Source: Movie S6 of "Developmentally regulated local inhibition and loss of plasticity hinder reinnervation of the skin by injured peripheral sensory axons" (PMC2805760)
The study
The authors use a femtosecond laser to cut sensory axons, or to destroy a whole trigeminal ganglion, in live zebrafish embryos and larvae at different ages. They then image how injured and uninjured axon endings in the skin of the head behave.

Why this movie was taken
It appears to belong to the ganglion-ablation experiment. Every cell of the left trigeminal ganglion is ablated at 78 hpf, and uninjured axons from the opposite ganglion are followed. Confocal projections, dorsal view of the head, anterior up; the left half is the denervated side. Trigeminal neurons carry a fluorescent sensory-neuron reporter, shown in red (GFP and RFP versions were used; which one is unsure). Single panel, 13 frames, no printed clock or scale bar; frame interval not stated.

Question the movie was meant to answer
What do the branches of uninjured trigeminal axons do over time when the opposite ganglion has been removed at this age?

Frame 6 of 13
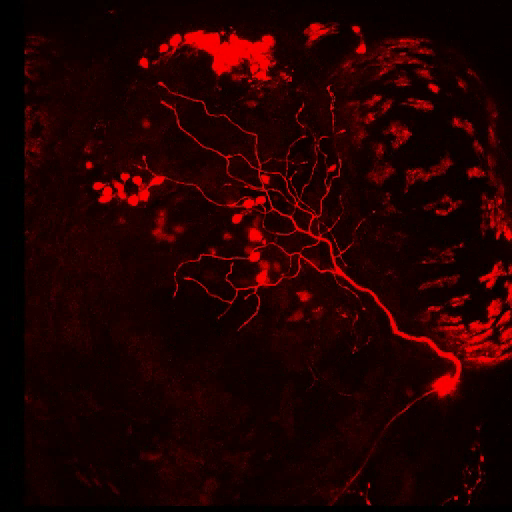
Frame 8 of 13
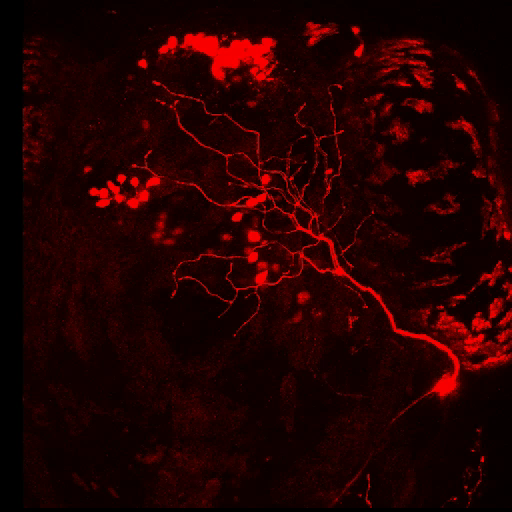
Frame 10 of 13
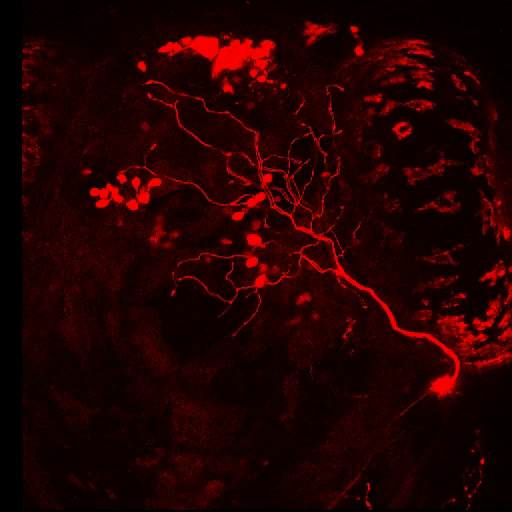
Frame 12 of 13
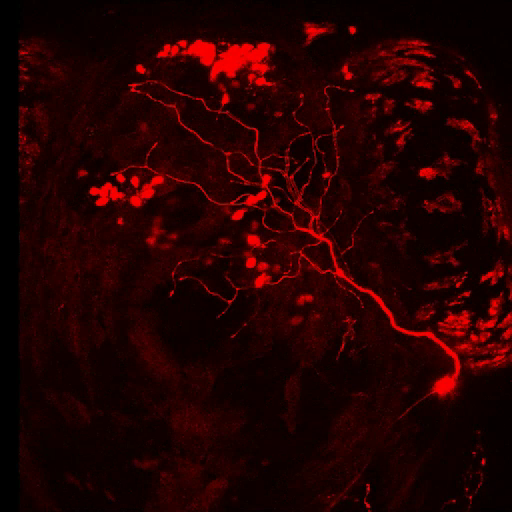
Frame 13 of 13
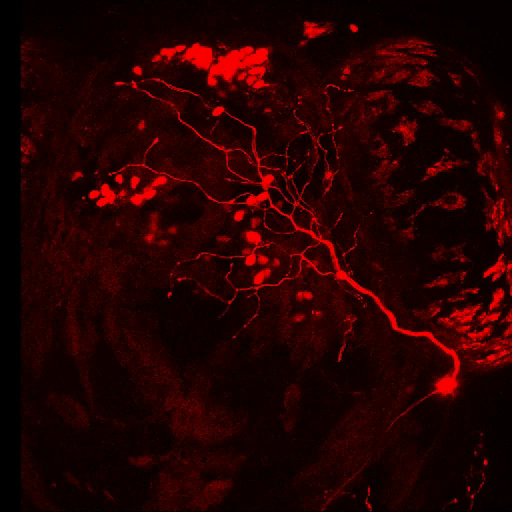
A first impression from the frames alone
Two sister endings that ran side by side converge, overlap, and growth continues past the meeting place. The frames show the two endings running roughly parallel with a gap until about frame 9, drawing together in frames 10-11, overlapping in frame 12, and a process extending further left in frame 13 while the stretch of the more anterior branch next to the meeting dims. In wild-type embryos, contact between these peripheral axons is usually followed by retraction or turning (PMC9596160). It is a guess that self-repulsion is weaker at this age, that one branch may grow along the other, or that one is starting to withdraw. Crossing at different depths is the plain alternative, and the movie ends too soon to tell.

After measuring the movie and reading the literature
Two branches of one skin neuron cross
In one larval zebrafish, two branches that appear to belong to one skin-sensing neuron grow together and overlap in the flattened image, and one ending continues past the other; whether they touch, and what happens later, cannot be told from the movie.

Two tests that would decide this finding could not be run: the depth of each branch, and their fate after the last frame. What follows concerns one encounter, in one arbor, of one fish.

Trigeminal sensory axons form thin arbors between two skin layers and are described as repelling one another. The movie follows an arbor with one visible soma after the opposite ganglion was removed at 78 hpf. Figure 3B' shows the same cell with the same outline as frame 13, so this is Movie S6.

The first reader's description holds. The two leading endings kept a gap of about 18 pixels (17 micrometres) in frames 5-8, then closed to 12, 9 and 5 pixels in frames 10-12. In frame 12 the posterior ending has turned forward onto its sister. In frame 13 it lies across the sister's line, and a bright tip has moved 14 pixels further left while the posterior ending stayed at the same x. The trunk moved at most 0.2 pixel, so drift is not the cause. That the branches are sisters, and that the far tip belongs to the anterior one, is inferred by tracing by eye.

Several results speak against continued growth free of repulsion. The posterior ending turned and stopped advancing. The anterior stretch dimmed from 155 to 102, although part of that branch was already dimming before the overlap. A spur pointing at the sister was lost without overlapping it. Just one frame follows the meeting. Its interval is uncertain, because frames 12-13 differ more than most neighbours.

Other evidence makes the event look ordinary. One side branch lies across a sister in 13 of 13 frames, though this too may be a difference in depth. A loop between sisters is seen only with gaps. Of five other movies, S4 shows one new sister contact, still in place one frame later; that sprout did not grow past. None shows growth past a sister, and three were only sampled.

The paper prints the crossing in Figure 3B' without comment. The nearest study, PMC9596160, finds that embryonic wild-type peripheral axons usually retract or turn after contact, but in younger trunk neurons at minute-scale intervals. What remains new is one projected sister overlap at a later age.

Verdict: the overlap is real and most likely an ordinary crossing or brief contact. Weakened self-repulsion is an untested guess, at about 8%. Z-stacks, later frames and matched younger embryos would decide it.

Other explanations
1. Normal avoidance caught early, with withdrawal after the last frame (about 22%). For: turn, stop and dimming above; a posterior-branch spur pointing at the sister is bright in frames 7-11 and gone by 12-13 without overlap; S4 sprout stops on its sister. Against: the tip beyond the crossing advanced 14 px after the meeting, its largest step apart from frames 3-4; part of the dimming preceded overlap. The swap variant (posterior branch owns the far tip and the anterior one is withdrawn) cannot be excluded.
2. Weakened self-repulsion at this age (about 8%). For: 1 of 1 encounter here and 1 of 1 in S4 show no withdrawal by the last frame. Against: only one frame follows either, no depth data, no matched embryonic rate, 0 of 1 growth past in S4, and the spur loss.
3. One branch growing along the other (about 3%). Against: steep angle, only a few pixels shared.
4. Drift or compression artefact alone (under 2%). Against: stable trunk, and separately processed Figure 3B' shows the same crossing.

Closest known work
Nearest: PMC9596160 (passages opened). Wild-type zebrafish Rohon-Beard peripheral axons usually retract or turn after self or non-self contact; fasciculation is rare in wild type and common in klc4 mutants. Same: live sister encounters in skin axons. Differs: trunk neurons of embryos from about 18 hpf, minute-scale imaging. Left as new: one projected sister overlap in a trigeminal arbor after 78 hpf.
PMC2805760 (opened): source; repulsion stated, crossing visible in Figure 3B', not discussed.
PMC8200473 (passages opened): review; out-of-plane dendrite crossings in Drosophila and vertebrate neurites crossing below innervated skin. Differs: the passages read give no zebrafish case.
PMC6450671 (passages opened): epidermal ensheathment; depth shift lets fly neurons share territory. Differs: not sister axons.
PMC7607007 (passages opened): overlap between labelled larval afferents; no sister encounter in the passages read.
Sagasti 2005 (original tiling study) did not appear in searches and was not read.

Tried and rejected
Drift: rejected, trunk shift at most 0.2 px at frames 9-13; up to 1.6 px in frames 3, 4 and 6. Automatic labelling failed because branches merge or break, so tips were re-found in hand-set boxes. Fasciculation: no shared run of branch. Depth: not readable from a projection. Dimming as a contact response: not established, since some preceded the overlap and only three comparison segments over one frame pair were measured. Crossings per arbor across movies were not counted, because labelling density differs. Seven literature searches found no report of sister crossing in trigeminal axons past 78 hpf.

